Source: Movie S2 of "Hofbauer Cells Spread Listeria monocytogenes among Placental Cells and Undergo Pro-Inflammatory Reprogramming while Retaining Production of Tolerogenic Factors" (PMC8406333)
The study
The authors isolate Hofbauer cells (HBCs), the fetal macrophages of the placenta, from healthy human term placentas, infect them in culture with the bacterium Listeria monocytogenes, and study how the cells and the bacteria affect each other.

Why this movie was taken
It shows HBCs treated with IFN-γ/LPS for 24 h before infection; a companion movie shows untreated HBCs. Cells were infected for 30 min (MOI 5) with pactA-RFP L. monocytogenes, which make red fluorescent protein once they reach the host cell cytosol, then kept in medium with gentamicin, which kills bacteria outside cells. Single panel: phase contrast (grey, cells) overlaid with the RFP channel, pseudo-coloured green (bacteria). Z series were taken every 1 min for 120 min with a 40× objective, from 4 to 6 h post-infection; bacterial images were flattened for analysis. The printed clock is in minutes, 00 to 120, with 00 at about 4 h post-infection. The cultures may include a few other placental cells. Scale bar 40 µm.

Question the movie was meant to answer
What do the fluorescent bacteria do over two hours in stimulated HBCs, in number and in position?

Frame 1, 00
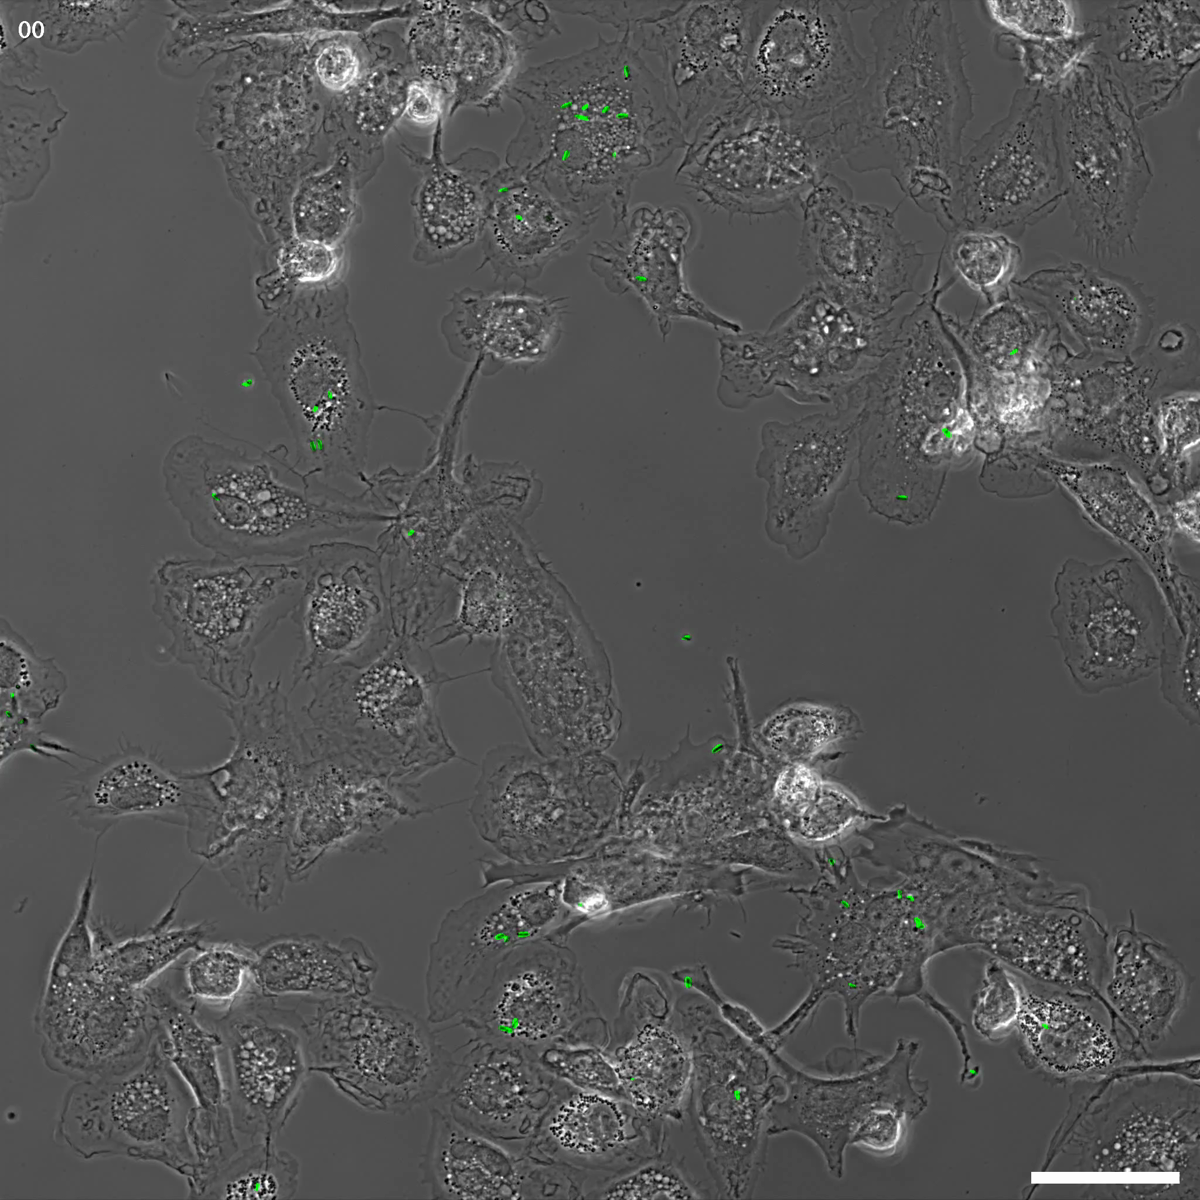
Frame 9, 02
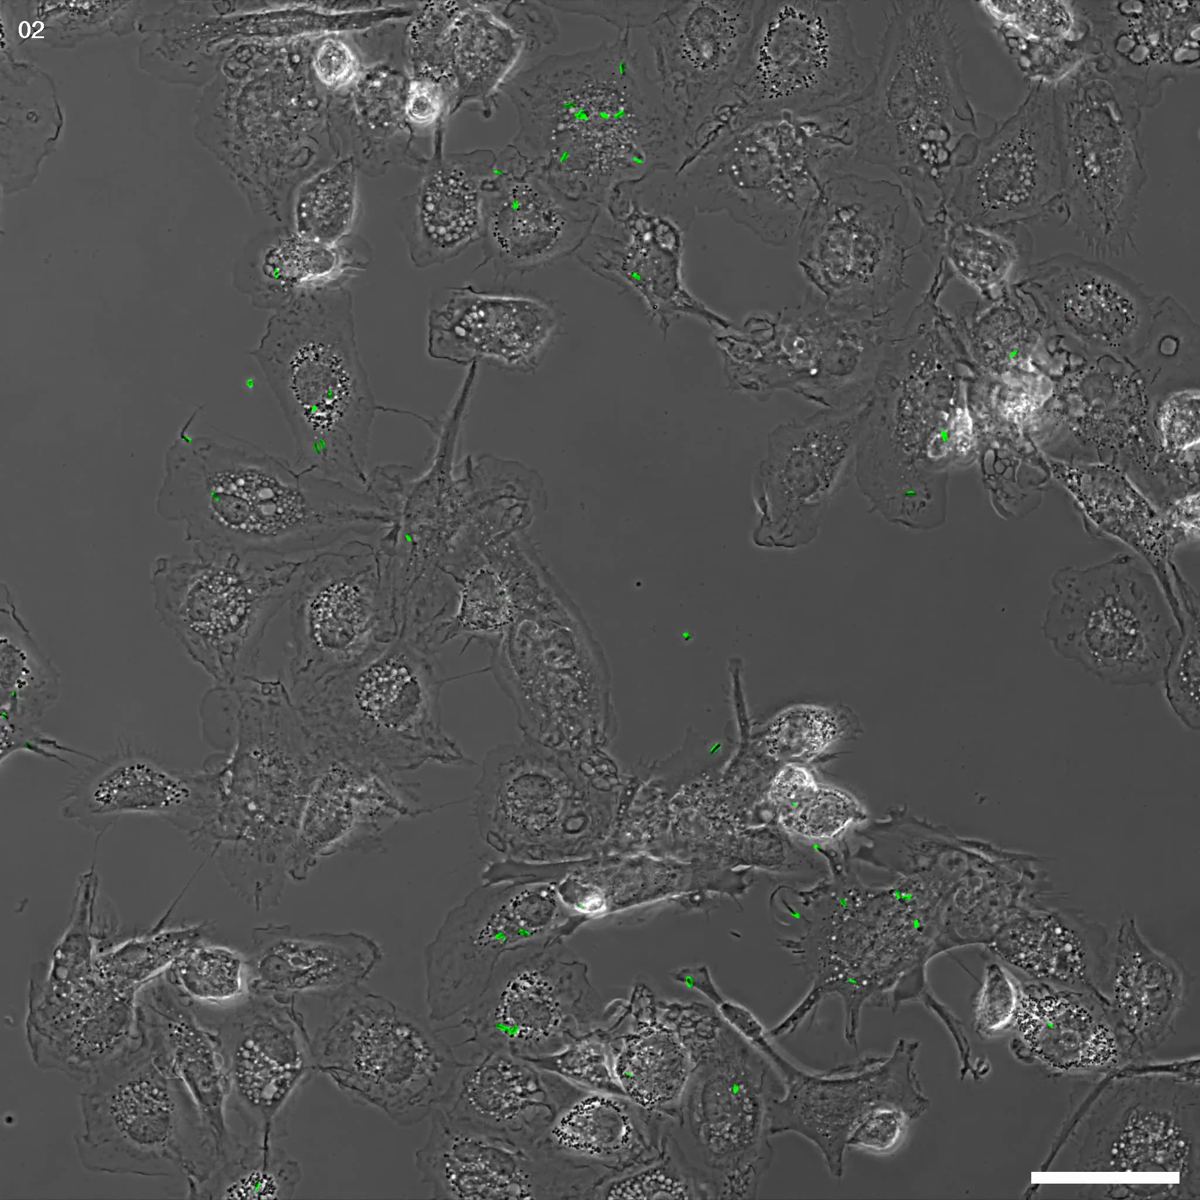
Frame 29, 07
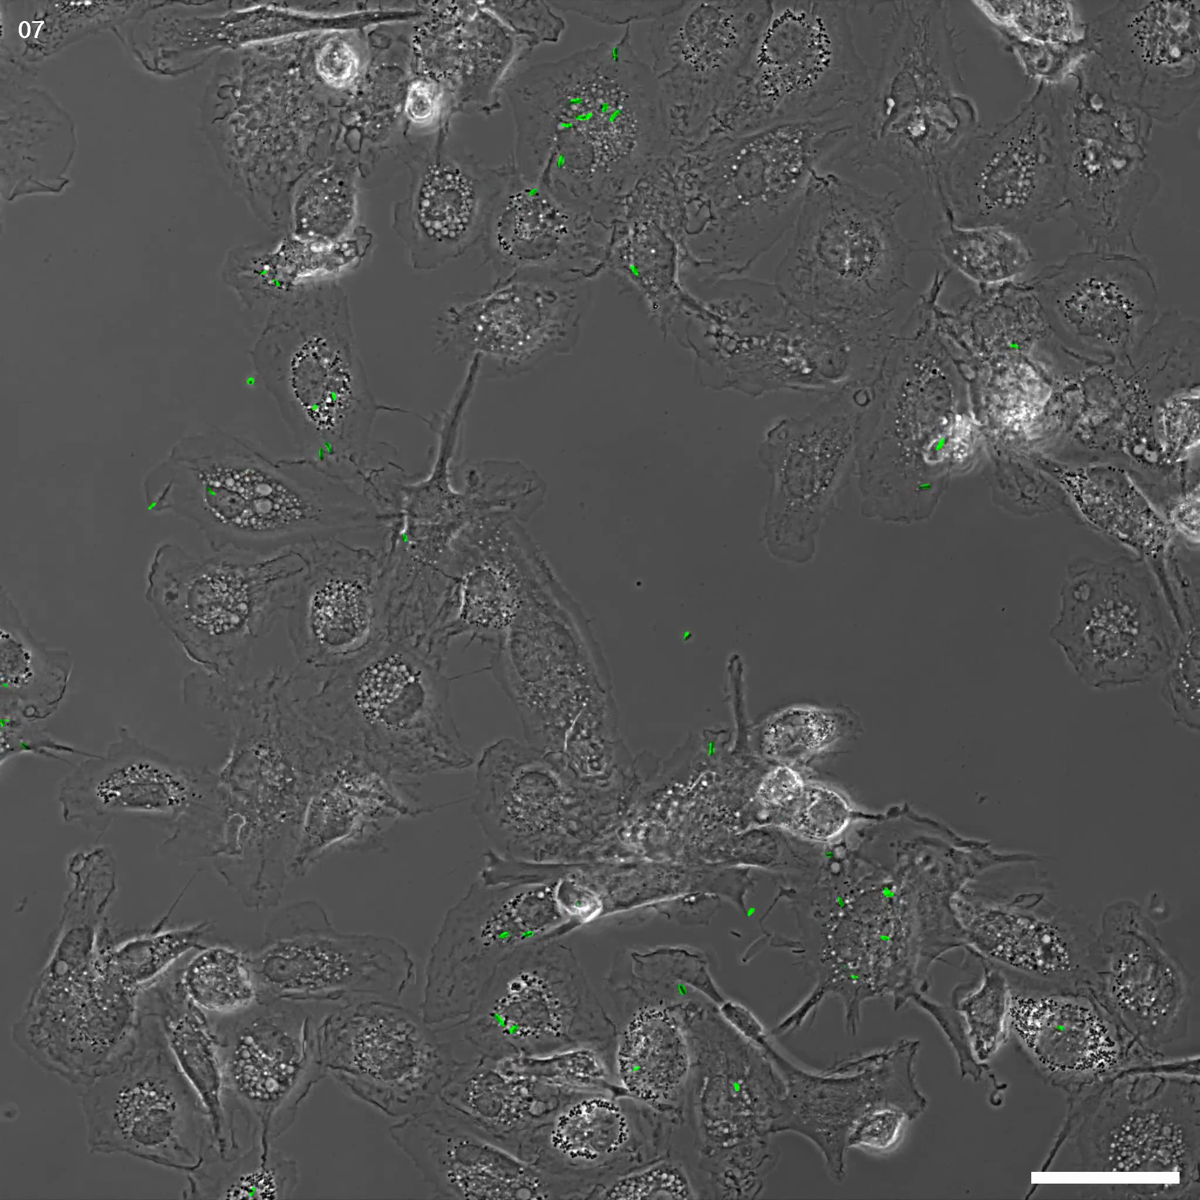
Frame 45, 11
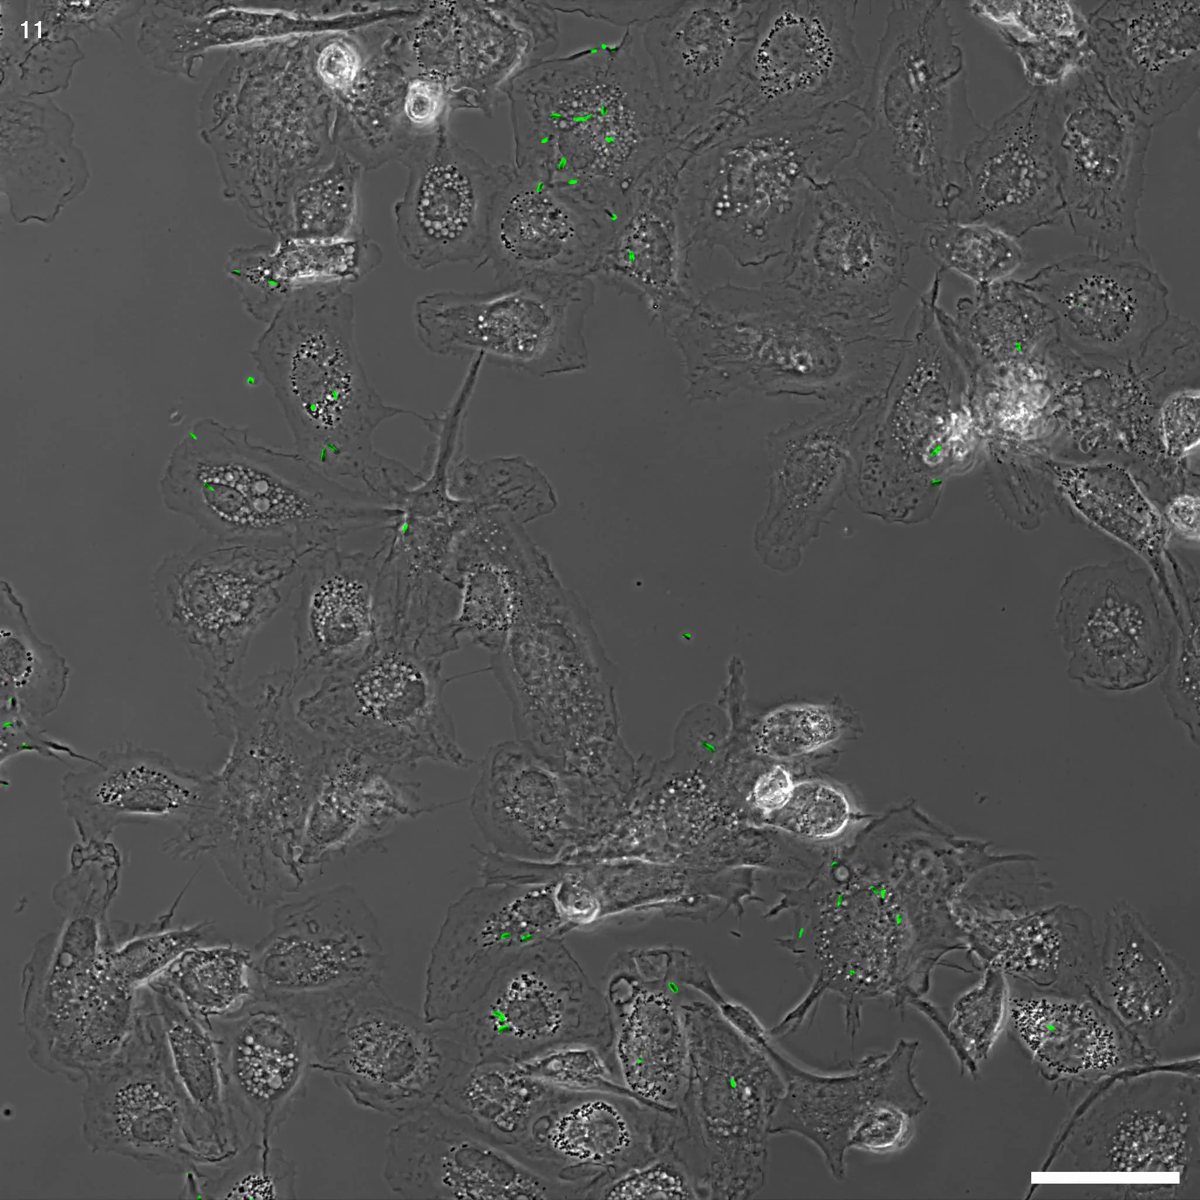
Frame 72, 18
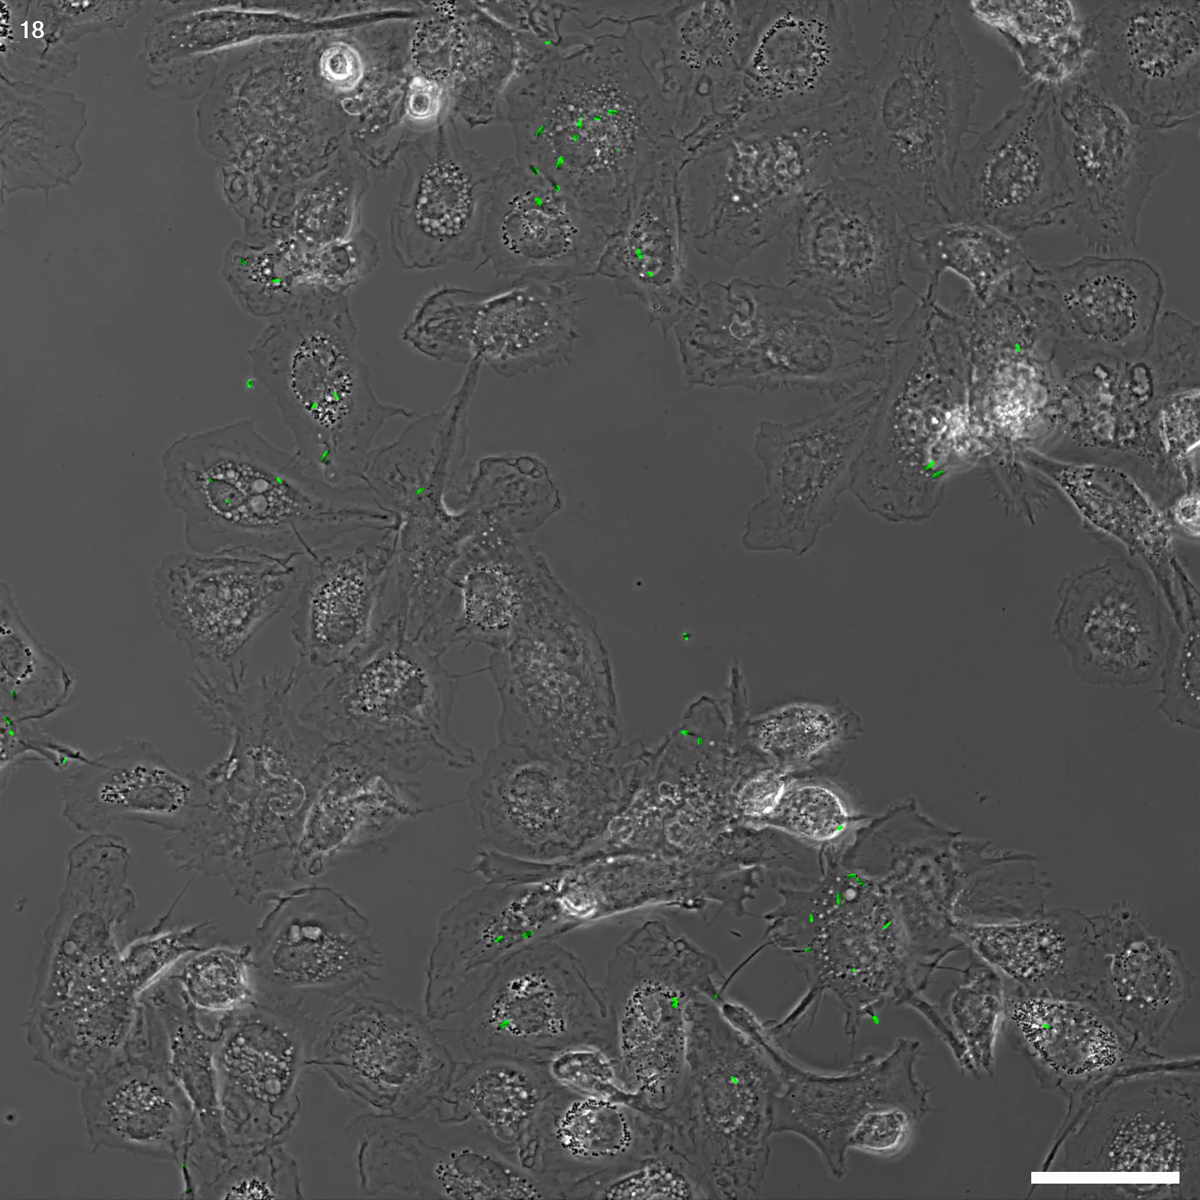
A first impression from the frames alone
Cytosolic Listeria move and spread in primed macrophages without a matching rise in bacterial mass. The notes count separate RFP-positive bodies rising from about 43 to nearly 70 by clock 60 and then levelling off, while total RFP area stays roughly level. Rods still reach cell borders, leave on stalks and settle in neighbours throughout. ActA-based motility needs live, metabolically active bacteria, so two hours of movement with little net growth suggests that priming may limit division while sparing actin propulsion (inference). The companion untreated movie, measured the same way in the notes, more than doubles its RFP area. Bleaching, loss of some cells' signal, export and different starting loads could produce the same mismatch.

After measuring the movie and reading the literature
Listeria in primed macrophages keep moving, grow slowly
In one filmed field of interferon-primed placental macrophages the number of glowing Listeria rose by about a third while their total glow stayed flat and many kept moving; the paper already reports slower division with unchanged movement speed, and the flat glow alone does not show that growth stopped.

Listeria that reach the cytosol of a macrophage divide and ride on actin tails. The first reader saw the number of fluorescent bodies rise in primed Hofbauer cells while total area stayed level, and suggested that priming limits division but spares propulsion.

Limits first. There is one primed and one untreated field. Divisions, transfers and CFU cannot be measured here, and a bleach correction for living bacteria could not be made.

The pattern is in the pixels. Bodies go from 43 to 66-69 at clocks 60-109 and end near 60, while area changes by a factor of 0.94. The count doubles at a rate of about 111 min in the first hour, then falls slightly. The untreated field, with the same code, gains 2.36-fold in number and 2.50-fold in area. The primed gain depends on definition: at the highest threshold it vanishes (38.4 to 38.7), and counting by area equivalents shrinks it. Rods keep moving in the primed field.

Why area is flat is untested. Median body area falls from 42 to 26-28 px. Large groups break up early. Two of two isolated rods outside cells lose their displayed RFP with a half-life near 35 min while their phase images persist, so label loss happens in bodies that cannot renew it. I first took this as bleaching of everything. The track cohorts spoke against that: 15 of 20 bodies present at the start end dimmer, but their median 15-20 min ratio is 0.99, and 38 of 52 that start later brighten. A stranded rod in the untreated movie also did not fade over 30 min. Flat area therefore neither proves arrested growth nor is explained by bleaching alone.

What remains is a smaller net gain in number, with continued movement. The paper reports this in three placentas: doubling 84 min untreated and 104 min stimulated, unchanged speed, and a larger non-motile share when stimulated. My tracking agrees in direction, with 249 of 381 primed and 70 of 150 untreated ten-minute segments staying within 2 um, though fast rods are lost by the linker. Hence "sparing propulsion" is half right: speed is spared, the moving share is not. Fewer bacteria carry F-actin, and stimulated cells still spread bacteria.

The fitted doubling in this field, 206 min, is longer than the published mean, perhaps by chance of field. A balance between division and loss is possible (0.08). Related work shows IFN-g-induced coating of cytosolic Listeria and uneven replication in macrophages. The observation is real; its biology is already in the source paper. A constitutive fluorophore, sparse illumination and CFU at 4 and 6 h would settle the rest.

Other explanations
A. Priming nearly stops net growth in the cytosol while sparing propulsion (first reader): 0.15. For: count slope negative after clock 60 and flat area. Against: count rises with about 111 min doubling in the first hour; paper gives 104 min mean; motile share is reduced, so propulsion is not wholly spared.
B. Label loss or clump dispersal alone creates the whole mismatch: 0.10. For: 2 of 2 isolated rods fade; moving bodies shrink from 38 to 22 px, reaching untreated size; area-based clump correction reduces the primed count slope to +0.05 to +0.14/h. Against: track cohort result; count gain still differs between movies.
C. Turnover, with division balanced by loss of RFP-positive bacteria: 0.08. For: plateau; paper suggests autophagy of non-motile bacteria. Against: no loss event was shown; extracellular rods fade too.
D. Field, starting load (43 against 15), gain or focus as sole cause: 0.07. For: n = 1 field each; left and right regions lose bodies while the upper group gains. Against: paper finds the same direction in 3 placentas.

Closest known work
Nearest: PMC8406333 (source, opened). Same: slower doubling, unchanged speed, continued spread in stimulated HBCs. Left as new: only that in this one field area is flat and the count levels off after clock 60, with unresolved cause.
PMC13267782 (opened): in IFN-g-activated THP-1 macrophages XIRP1 coats cytosolic Listeria in an ActA-dependent way; fully coated bacilli appear less motile, others escape. Differs: no growth against motility measurement.
PMC10478088 (opened in passages): in murine macrophages about 30% of interactions replicate and spread. Same: heterogeneity. Differs: no IFN-g priming in passages read.
PMC11838505 (opened in passages): growth slows late in epithelial foci while spread reaches fresh cells; same type of actA-promoter RFP reporter. Differs: epithelial cells, nutrient depletion.
PMC7723272 (opened in passages): IFN-g raises ferroportin in Listeria-infected THP-1 cells; no motility.
PMC5727416, PMC5644667, PMC7082077, PMC11974893 (search abstracts only): IFN-induced factors block actin motility of other bacteria.

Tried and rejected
Splices or repeats: none beyond the four-fold display of each clock; four steps last 3 frames, so my clock labels can be about one minute off late in the movie. Threshold choice: plateau kept at 25, 35, 50; at a high threshold (120) the primed count does not rise at all, 38.4 to 38.7, which goes against a firm count gain. Area-equivalent count: primed slope falls to +0.14/h (45 px unit) or +0.05/h (30 px unit), untreated stays near +0.5/h. Uniform bleaching, which I favoured at first: rejected as a general account by the track cohorts. Adding the 35-min fade back to the totals gave about 1.0-1.2/h primed and 1.4-2.0/h untreated; not used, since living bacteria do not fade at that rate. Untreated bleaching reference: one stranded rod, from clock 86-90 only, did not fade. Not done: manual counts of divisions or transfers; separate drift measurement (isolated rods stayed in place).

